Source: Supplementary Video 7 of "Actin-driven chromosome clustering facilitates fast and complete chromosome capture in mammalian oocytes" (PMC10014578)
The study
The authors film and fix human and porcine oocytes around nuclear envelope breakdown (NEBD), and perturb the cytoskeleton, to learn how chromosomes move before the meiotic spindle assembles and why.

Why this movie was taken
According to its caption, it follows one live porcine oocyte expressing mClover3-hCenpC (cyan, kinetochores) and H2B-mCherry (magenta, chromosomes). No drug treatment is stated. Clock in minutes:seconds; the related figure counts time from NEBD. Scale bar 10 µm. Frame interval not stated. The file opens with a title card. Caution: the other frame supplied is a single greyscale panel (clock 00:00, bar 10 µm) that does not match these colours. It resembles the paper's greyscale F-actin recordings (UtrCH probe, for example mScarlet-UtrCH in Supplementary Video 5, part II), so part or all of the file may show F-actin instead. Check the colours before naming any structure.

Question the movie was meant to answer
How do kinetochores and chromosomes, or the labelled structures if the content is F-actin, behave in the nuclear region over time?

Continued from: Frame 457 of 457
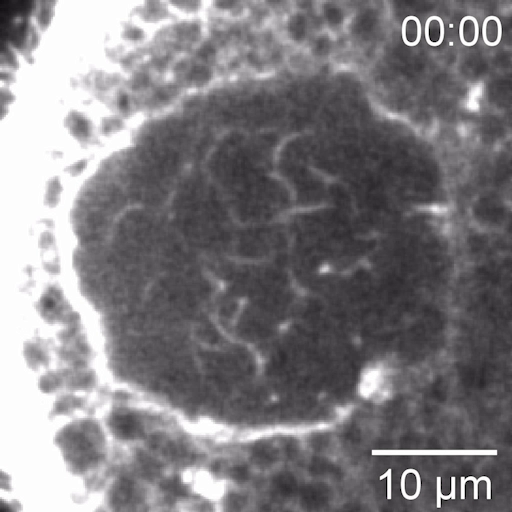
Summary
A porcine oocyte must gather bivalents scattered across a large nuclear volume before its spindle can capture them. At 00:00, condensed bivalents occupied about 30–35 µm, with kinetochores facing in various directions. From about 03:00 they converged unevenly, often below 1 µm/min, while the central ones tightened into a ring. Peripheral bivalents folded and turned as they moved. By 18:00 they formed two masses, which reunited by 22:30, and the last obvious outlier seemed to join by 25:30. The resulting column shortened from about 17 to 13 µm by roughly 33:00, with most visible CENP-C foci inside and arms outside. From then to 49:30 the group kept its size and posture, without a metaphase plate.

Actin cables inside the nuclear region probably drive the early gathering and may pull on kinetochores directly: in other oocytes of this study they touch and move with kinetochores, and the contact is seen under nocodazole. Microtubules probably contribute later, but neither filament was labelled in this oocyte. The closing greyscale image is F-actin (UtrCH) in another oocyte; its single time point reveals no motion.

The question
The movie answers this partly. Chromosomes clearly move inward and merge (frames 73–175). Kinetochores shift from mixed orientations (frames 73–103) to a mostly internal position with arms outward (frames 205–271). The best single case is the V-shaped bivalent: its outer CENP-C focus swings from beyond its chromatin to the inner side and stays there, both foci facing inward, until it joins the group (frames 121–139). Other bivalents turn only partly, and one focus moves outward on an extended arm (frames 163–175). As a group, CENP-C's mean distance from the centre falls from about 96% to 89% of H2B's between 25:30 and 33:00, so the clearest shared arrangement comes after most gathering; a focus on the upper lobe's tip remains until at least 46:30. Projection and focal changes limit tracking. Nothing here tests actin dependence. Frame 457 shows an actin shell and interior cables, but says nothing about their behaviour over time.

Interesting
1. The central bivalents form a hollow ring that shrinks from about 11 to 5.5 µm and fills by about 13:30. In pig oocytes chromatin often rings the nucleolus before NEBD, but the nucleolus has gone by the stage just before it (PMC4806380), so the ring may keep the memory of a nucleolus or its last remnant (low to moderate confidence). Co-imaging nucleophosmin or fibrillarin would test this.

2. Around 22:30–25:30, the last bivalent covers about 5 µm in 3 min, roughly twice the earlier pace, while another extends an arm with its kinetochore outward, then retracts it. About 2 µm/min is far below the roughly 9 µm/min after microtubule capture in starfish oocytes (PMC6080919), so actin cables tugging on single kinetochores are at least as likely as unstable microtubule capture (low confidence, since unfolding or tilting could mimic the extension). UtrCH with EB3 or MAP4 imaging, and acute nocodazole or actin disruption at this stage, would separate the forces.

3. In the separate F-actin oocyte, the shell is thickest toward the cortex and along an adjoining stretch. Unequal assembly there, or of the cables inside, could make chromosome transport uneven (low confidence from one plane). Three-dimensional UtrCH, H2B and CENP-C imaging could relate local cable contacts to each bivalent's speed and turning.

